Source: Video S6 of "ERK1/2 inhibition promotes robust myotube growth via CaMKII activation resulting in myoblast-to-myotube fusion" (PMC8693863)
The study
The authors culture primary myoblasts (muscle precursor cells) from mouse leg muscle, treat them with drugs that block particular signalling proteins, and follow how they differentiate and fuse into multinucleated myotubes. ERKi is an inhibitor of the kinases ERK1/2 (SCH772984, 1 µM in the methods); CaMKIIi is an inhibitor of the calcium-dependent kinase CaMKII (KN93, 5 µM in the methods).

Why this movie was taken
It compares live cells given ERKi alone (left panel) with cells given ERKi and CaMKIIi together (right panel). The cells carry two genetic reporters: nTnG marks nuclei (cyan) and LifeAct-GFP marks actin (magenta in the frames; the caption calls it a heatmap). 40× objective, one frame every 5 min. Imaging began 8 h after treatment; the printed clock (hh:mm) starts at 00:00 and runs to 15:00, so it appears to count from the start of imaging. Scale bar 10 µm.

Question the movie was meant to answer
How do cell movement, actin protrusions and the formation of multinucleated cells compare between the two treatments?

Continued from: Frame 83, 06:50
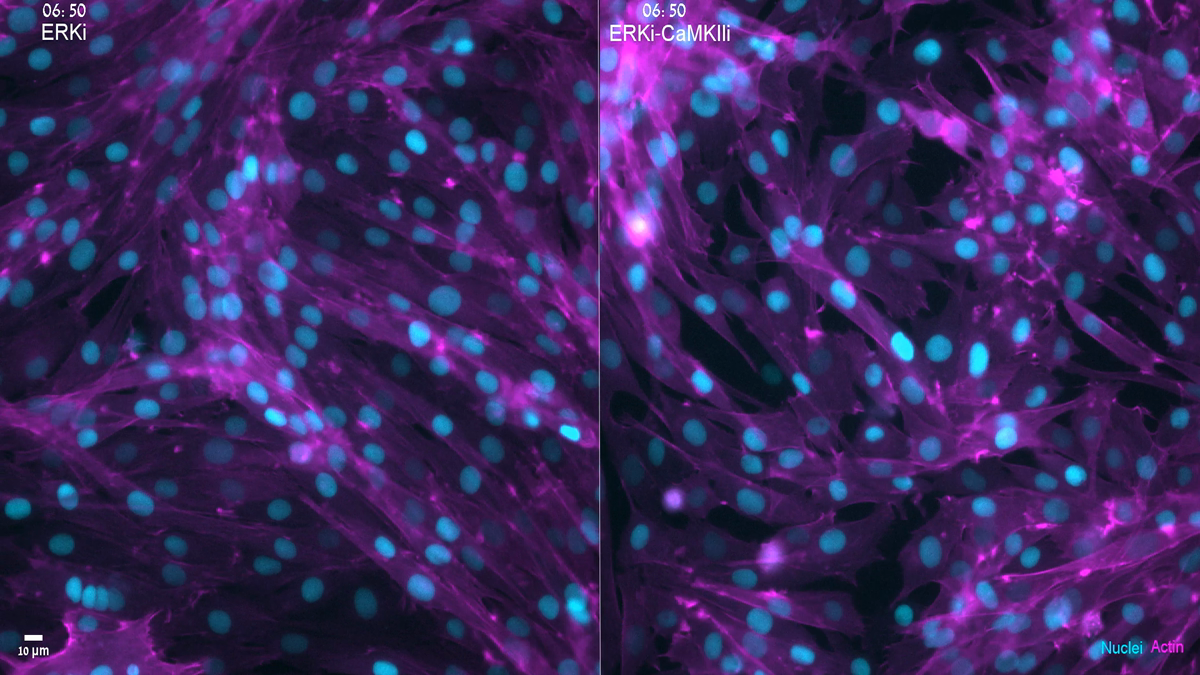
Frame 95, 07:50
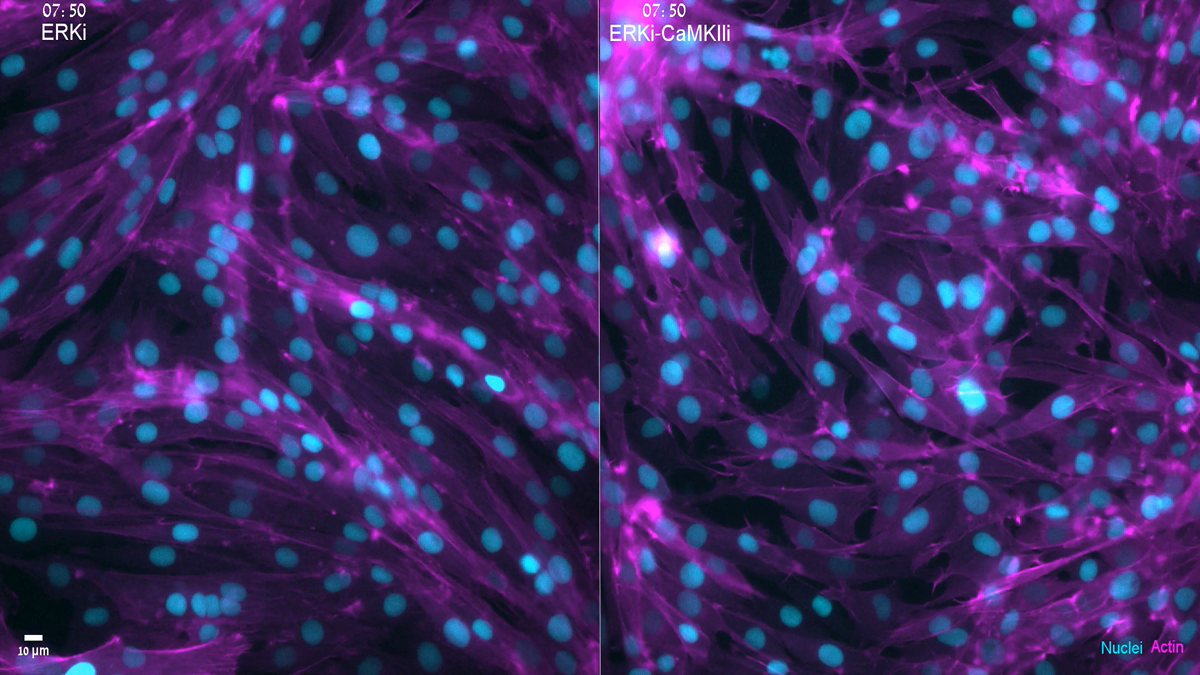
With ERKi alone, the culture now gives its best hint of fusion. The row of four nuclei by the ruffled cell moves together for an hour, covering about 60 µm, and draws level with a fifth nucleus that lies against its leading end by 07:50. The trailing nucleus starts to lag slightly, and the four reporter levels grow more alike, as expected if nuclear proteins pass through shared cytoplasm, although small focus changes could alter brightness too. Travelling as a unit strengthens the case for fusion; a tightly adhering chain of cells could do the same, and I cannot see the membranes. The LifeAct-rich column thins to a near single file of nuclei, while the diagonal stream stays aligned.

The doubly inhibited cells still trade partners. Their three-nucleus cluster comes apart by about 07:20, and two of its nuclei lie clear of the third before drawing back toward it, which suggests loosely adhering single cells. As tapered cells pull inward, a long gap opens beside them, while others refill much of the lower opening. Long, thin processes and a star-shaped actin focus by 07:50 show that CaMKII inhibition still allows protrusion and contact. At the upper gap, the two-lobed cell re-forms two nuclei and respreads by about 07:10, completing a late division about 15 h after treatment.

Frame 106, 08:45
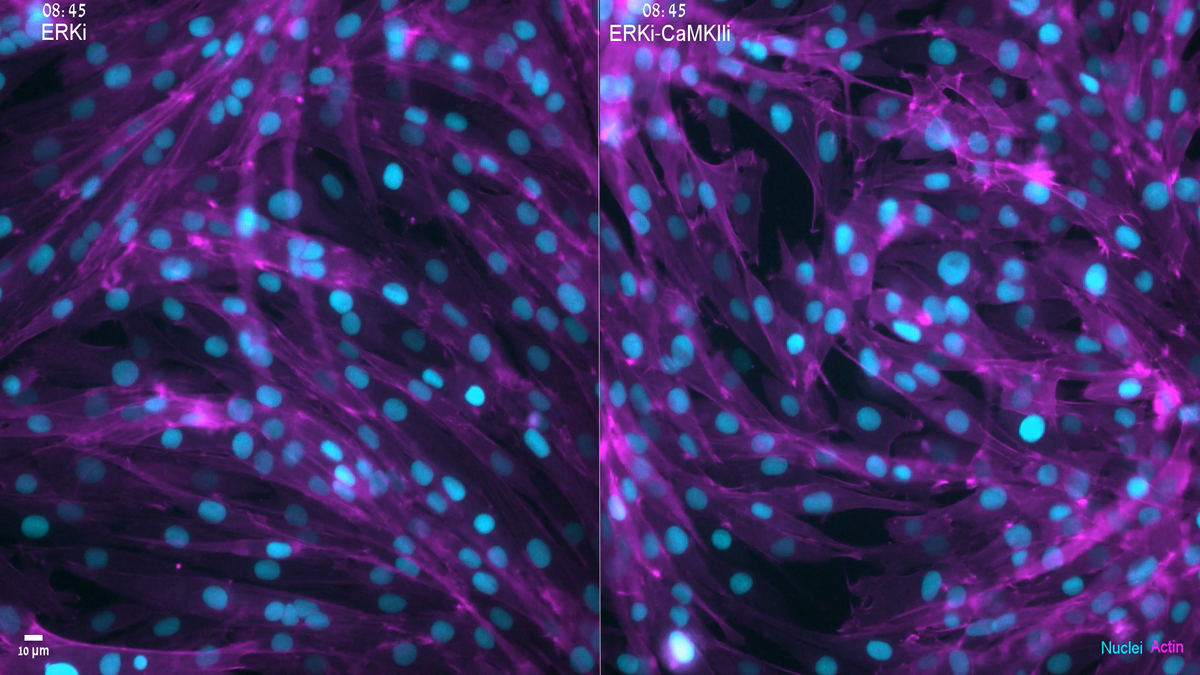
With ERKi alone, the case for fusion grows. The group near the ruffled cell travels roughly another 40 µm but does not keep the same members in contact: the trailing nucleus falls about 30 µm behind its neighbour, while the fifth nucleus slots in near the front, so four packed nuclei lead and one follows. All five still lie within what looks like one smooth, tapering cell body, so they probably share cytoplasm and shift position inside it, though tightly aligned single cells remain possible. Along the former LifeAct-rich column, at least three nuclei now lie pressed together in an actin-rich band, perhaps a second multinucleated cell, though stacked cells remain possible. The wider culture keeps its aligned layer.

The doubly inhibited cells behave differently where they touch. A large nucleus and its smaller neighbour move apart steadily from about 08:10. A second pair, packed side by side, slides past and separates by 08:35, and the brightest nucleus moves off by itself. The star-shaped focus largely dissolves. These cells crawl and meet, yet contacts come undone, consistent with a block after contact, at lasting adhesion or membrane merger. They also withdraw to leave a large lower gap, while cells partly refill the upper one.

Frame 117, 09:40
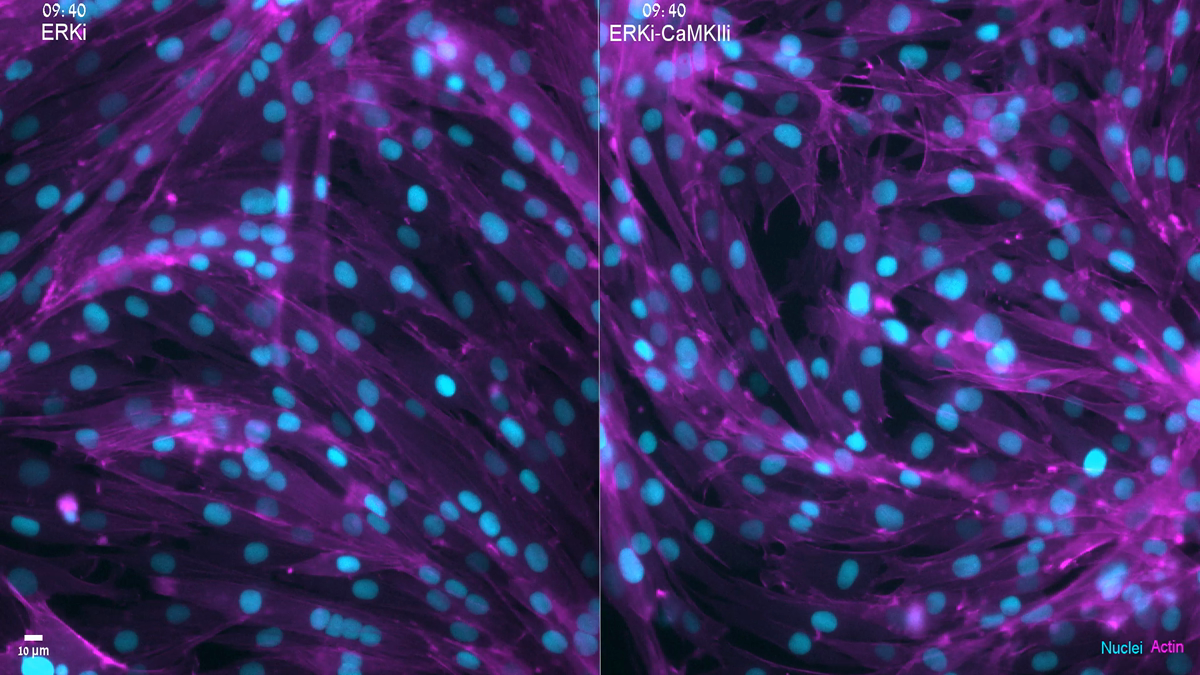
With ERKi alone, the second fusion candidate becomes more convincing. By about 09:10, nuclei beside the pressed-together group have fallen into a curved, near single file that leads into it, and by 09:40 a LifeAct-bright cable runs along this arch. Elsewhere, myotubes line up their nuclei along a shared actin-rich body, so this is probably a young myotube or cells joining one, though a tightly adhering chain remains possible. The four leading nuclei near the ruffled cell straighten into a row and travel on, about 25 µm, with the fifth following some 35 µm behind. Their reporter levels now lie within about a third of each other, which favours shared cytoplasm more strongly.

The doubly inhibited cells still crawl, but more slowly than at the start: their nuclei move about 27 µm/h against 40, and ERKi-alone nuclei have slowed to about 30. In related cultures, ERK-inhibited myoblasts slow as they differentiate (PMC10912675). The doubly inhibited cells close the large lower gap by about 09:05 and narrow the upper one. Around a side hub, their actin brightens into converging cables, so CaMKII inhibition spares actin assembly and probably contractile pulling. Yet two adjacent nuclei part within 20 minutes, and the brightest travels alone. One overlapping pair stays together in an actin-rich strand, but overlap could simply be stacking. I see no convincing fusion there.

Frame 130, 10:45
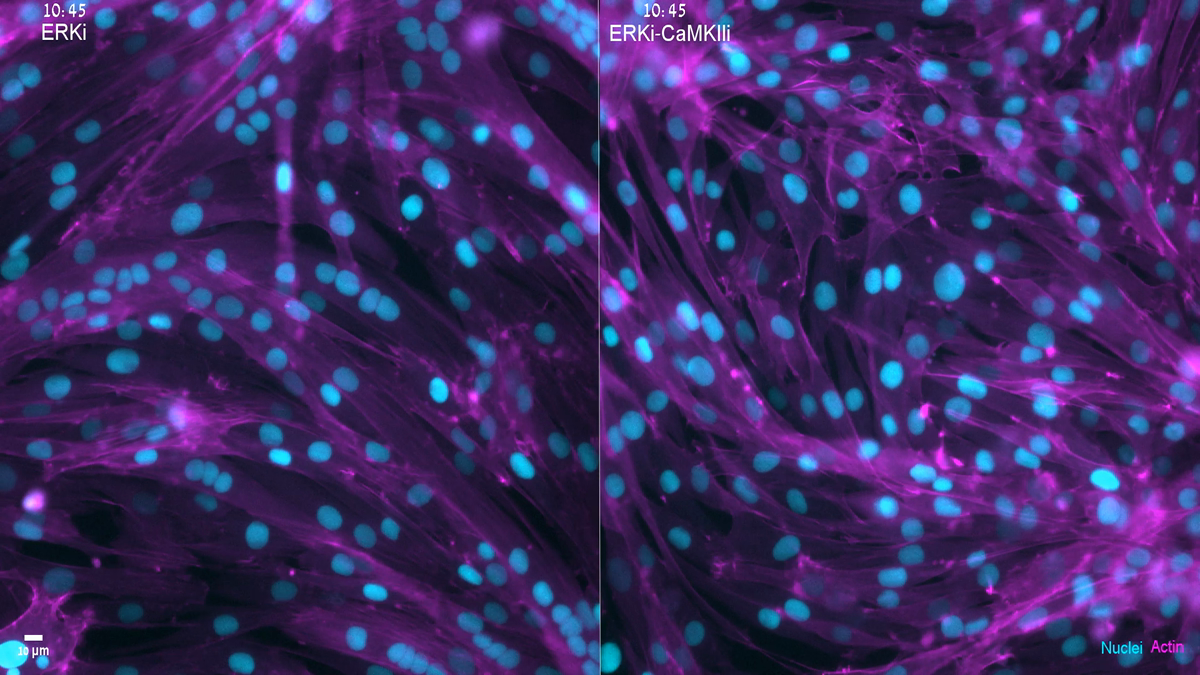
With ERKi alone, nuclei are now sorting into several ordered files, as expected if fusion is becoming widespread. The arch's packed cluster spreads into long, roughly parallel rows, and a tight row of at least four nuclei lies near its far end. The earlier four-nucleus row advances about another 45 µm, still grouped, while other files line up near it. In other myotubes, microtubule motors move and space nuclei; something similar may be happening here. The arch's bright LifeAct cable fades by about 10:10 while its nuclei stay aligned, so it was transient, perhaps a brief contraction. Without visible membranes, chains of single cells remain possible.

The doubly inhibited cells crawl and spread until both central gaps have largely closed. A bright, overlapping nuclear pair comes apart within 10 minutes: one nucleus moves off, while the other settles beside a third by 10:00 and remains there through 10:45. That pair could be binucleate, but closely touching cells look the same. Nearby, a LifeAct-bright body breaks into fragments, probably a dying cell.

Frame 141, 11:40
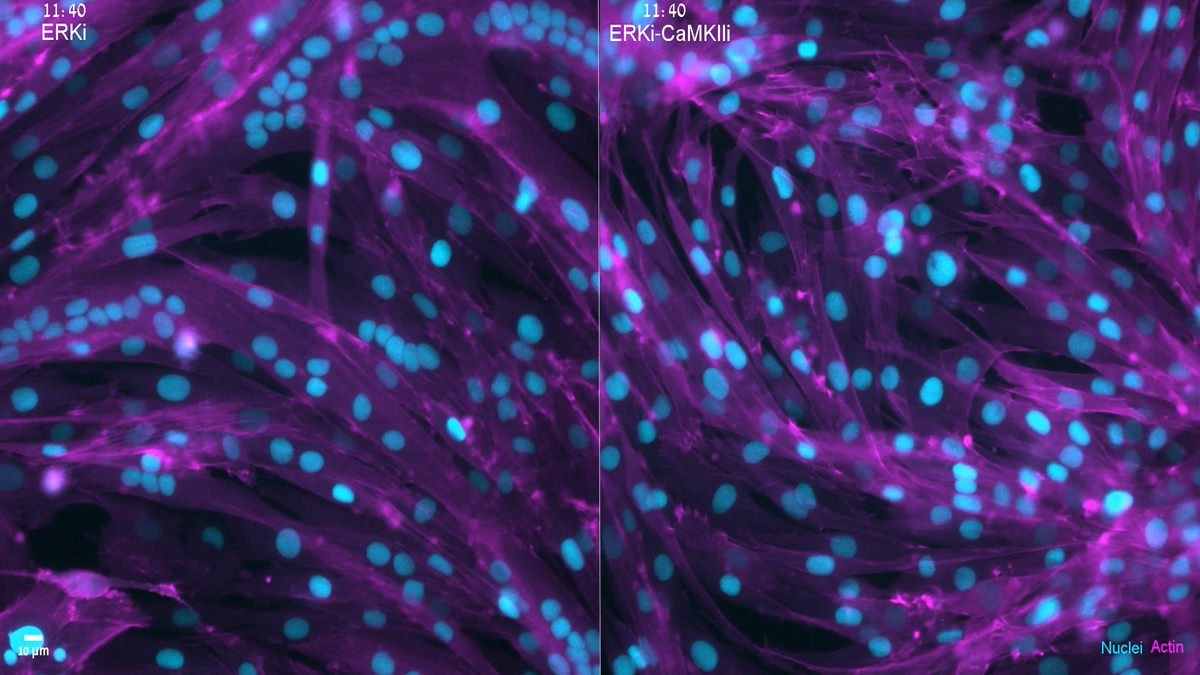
With ERKi alone, nuclei are now organised in groups, as expected if fusion has produced multinucleated cells. The tight row at the arch's far end packs into five touching nuclei by about 11:05, then glides roughly 22 µm along the fibre direction in unchanged order. Their reporter levels are similar, as expected if nuclear proteins are exchanged through shared cytoplasm. A separate group at the upper edge grows into a curving file of about ten nuclei, and another long row borders a broad, smooth cell body. These are probably young myotubes, possibly enlarging as more cells join, but I see no individual membrane merger.

The doubly inhibited cells stay mostly narrow and spindle-shaped, with nuclei scattered rather than filed. They keep pulling apart, reopening slits and a lower gap, while spiky actin persists. Three or four nuclei do stack tightly near the lower strand by 11:40, so limited fusion is possible, as is simple crowding. The contrast still favours a defect after contact.

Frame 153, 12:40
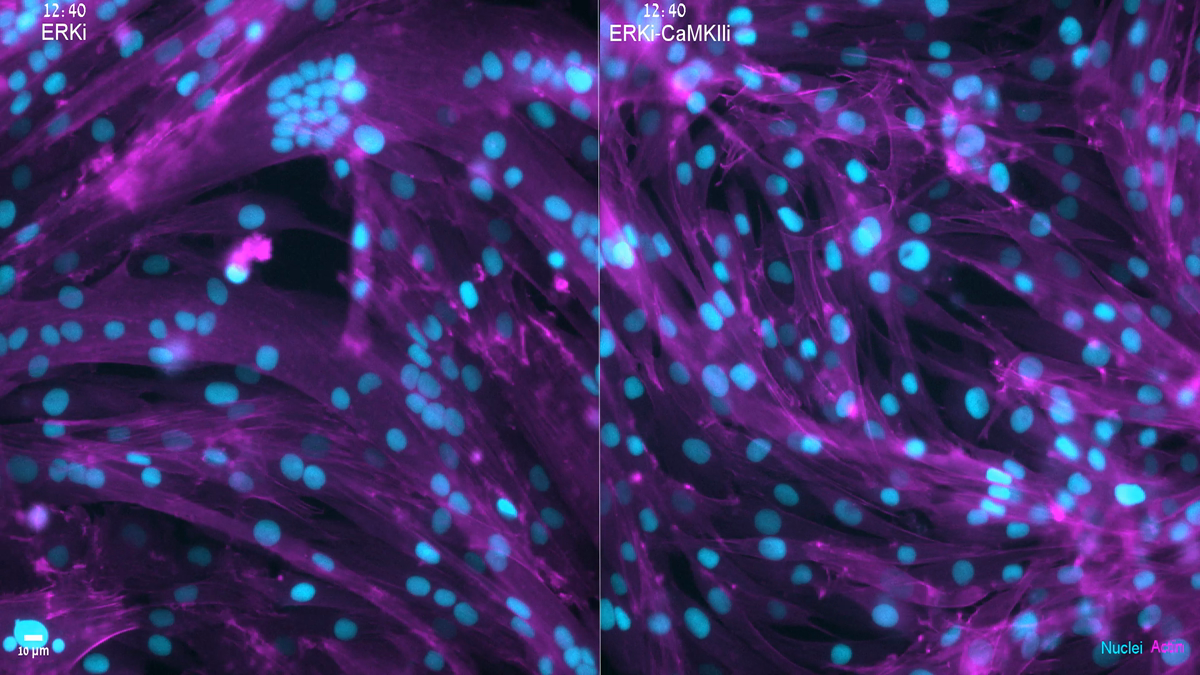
With ERKi alone, fused cells now seem to dominate: the curving file at the upper edge draws together over the hour into a compact block of more than twenty similarly labelled nuclei inside one broad, smooth cell body. Such close packing without visible LifeAct borders is hard to explain with separate cells, so I now read this as a myotube, probably gathering its nuclei along microtubules. The long row at the opposite edge instead spaces out into a looser file, as myotube nuclei can within shared cytoplasm. The five-nucleus row doubles up into a column of about ten, so it probably enlarges by fusion, though neighbouring nuclei could simply have slid in. A narrow strap of a cell spanning the gap presses its foot onto a broad cell, and from about 12:05 a compact LifeAct-rich patch marks that contact; this could be adhesion or the actin-rich protrusion that precedes fusion in other myoblasts. A LifeAct-bright body with a bright nucleus appears in the gap after 12:30, probably a dying cell.

The doubly inhibited cells stay narrow, with spiky edges and mostly scattered nuclei, and a gap opens centrally as they pull apart. Their stacked trio near the lower strand moves together throughout, strengthening the case for limited fusion: the block appears strong, perhaps not absolute.

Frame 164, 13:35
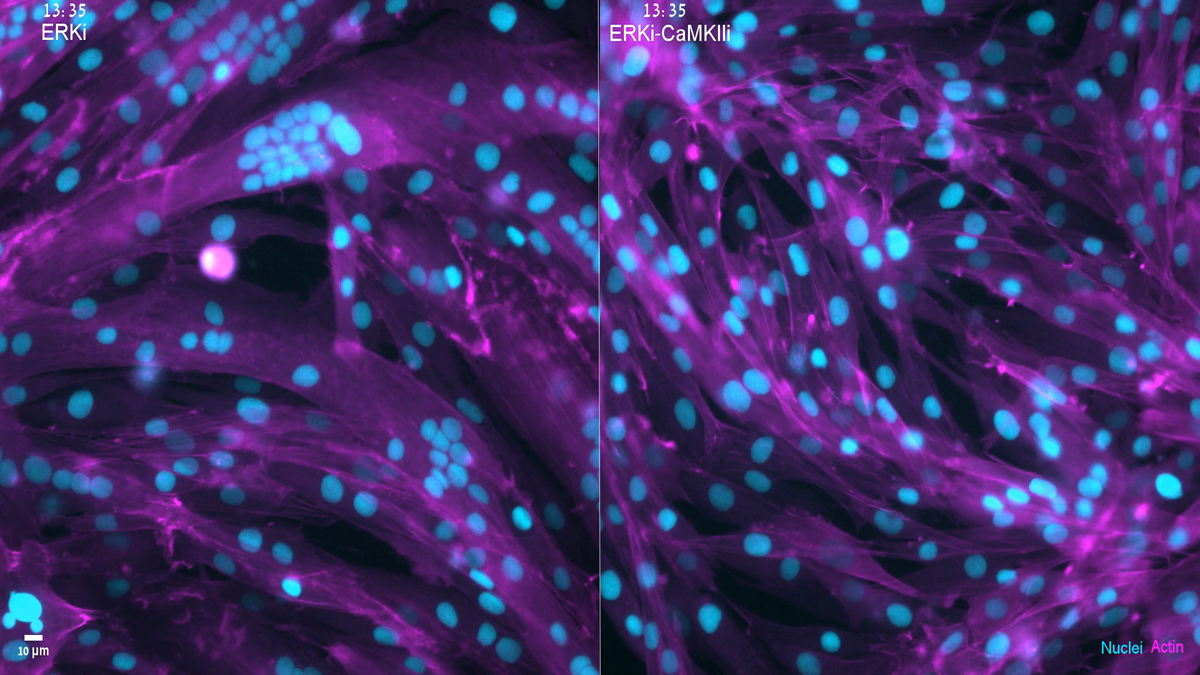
With ERKi alone, the fused cells are consolidating, and more come into view. The block of more than twenty nuclei holds together inside its smooth body, and two larger nuclei at its flank close up against it by 13:35. A second dense block, roughly as large, enters at the upper edge, so the first is no oddity. The column of about ten nuclei travels about 30 µm along the fibre direction over the hour, bunching into a compact rosette by 13:10 as it goes, as expected if motors gather nuclei in shared cytoplasm. The strap across the gap keeps its two nuclei evenly spaced, perhaps a thin binucleate cell, and its LifeAct-rich foot stays pressed on the broad cell throughout, so whatever this contact is, it lasts far longer than a passing touch. The LifeAct-bright body contracts from lobed to smooth and round with diffuse nuclear reporter, which still fits a dying cell.

The doubly inhibited cells remain narrow, with slits between them. Their stacked trio loosens into a spaced line after about 13:15, so the case for limited fusion I made at 12:40 weakens, although myotube nuclei can also spread out. One touching pair farther along still travels together.

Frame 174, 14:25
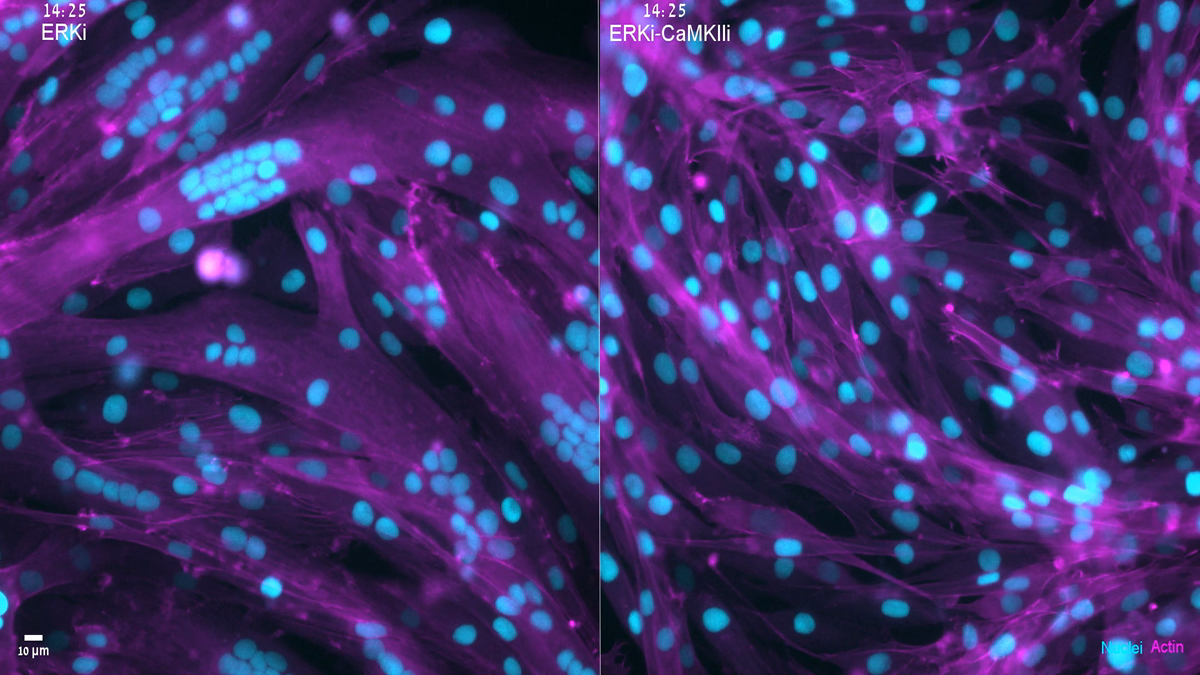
With ERKi alone, the fused cells are now moving and ordering their nuclei internally. The block of more than twenty tightens into neat, parallel rows and glides about 40 µm along its fibre, taking in the brighter nucleus at its flank. Motor-driven transport in shared cytoplasm fits. Another dense block enters beside the aligned stream, while the former rosette stretches back into a column.

The strap is probably fusing with the broad cell below. The LifeAct-rich patch at its foot, present for about 1 h 45 min, narrows to one corner at 13:50 and is gone by 13:55. The outline then flares smoothly into the broad cell, and from 14:00 the strap's lower nucleus slides down, reaching the junction by about 14:15 and lying inside the broad cell by 14:25. In regenerating mouse muscle, branched actin drives invasive protrusions that promote myoblast fusion (PMC12854672); an actin focus that dissolves just before the nucleus passes is what such a merger would leave. One cell crawling over another could still look similar. The strap's two nuclei therefore no longer keep their spacing. The LifeAct-bright body, rounded for over half an hour, splits into lobes by 14:25, fitting death better than division.

The doubly inhibited cells close their upper slit yet stay narrow and spiky. Nuclei crowd along the lower strand, but their overlap and unequal reporter still suggest stacked single cells.

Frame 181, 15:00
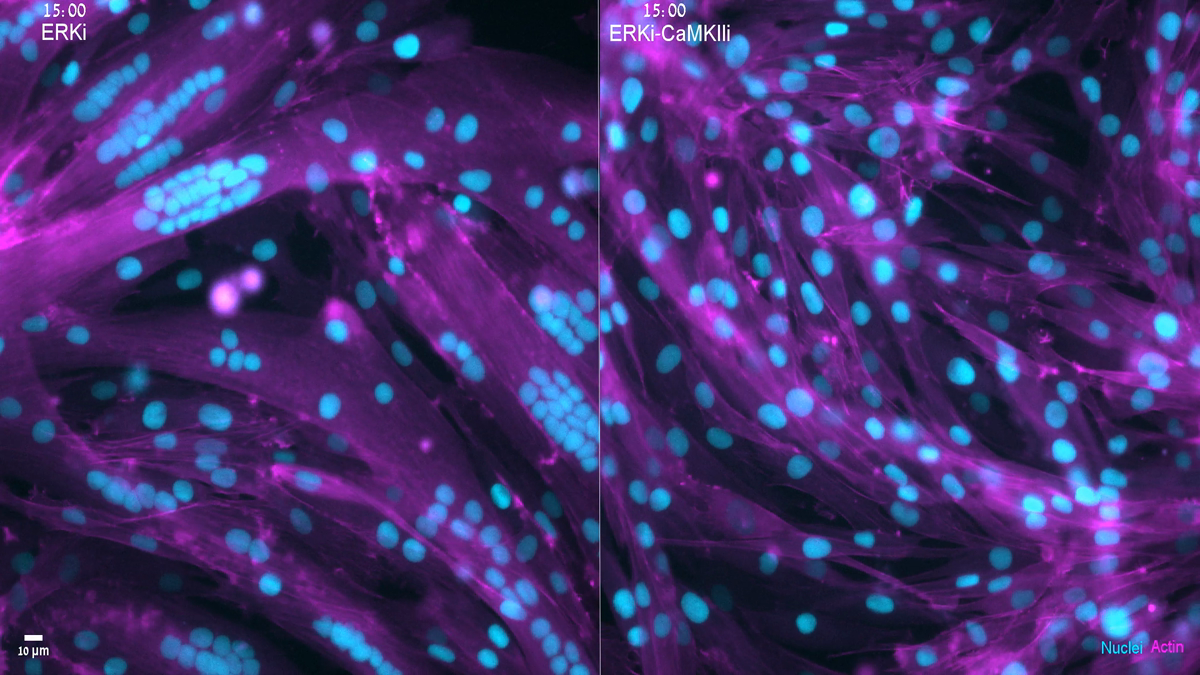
With ERKi alone, the strap seems to be absorbed by the broad cell below. Its lower nucleus slides about 35 µm farther into that cell with no visible boundary. The strap's upper end then tapers and lets go around 14:40-14:50, and by 15:00 it has collapsed into a LifeAct-bright knob holding its second nucleus at the junction. This strengthens the case for fusion, with actomyosin probably driving the recoil, though a retracting cell lying on top could look similar. The large nuclear block moves about 20 µm farther, while the group above sorts into parallel files. The LifeAct-bright body separates into two unequal spheres; death still seems likelier than division.

The doubly inhibited cells bear spiky protrusions and stay narrow, but they now crawl slowly: their nuclei move about 14 µm/h, roughly a third of the starting speed. Their lower-strand nuclei remain crowded and overlapping, with three keeping their spacing and others stacking into a short column, so stacked single cells or a small syncytium are both possible there. After 15 hours, they touch without forming the broad myotubes seen with ERKi alone. CaMKII activity therefore probably acts after contact, around fusion, although a differentiation defect or off-target KN93 effects remain possible.

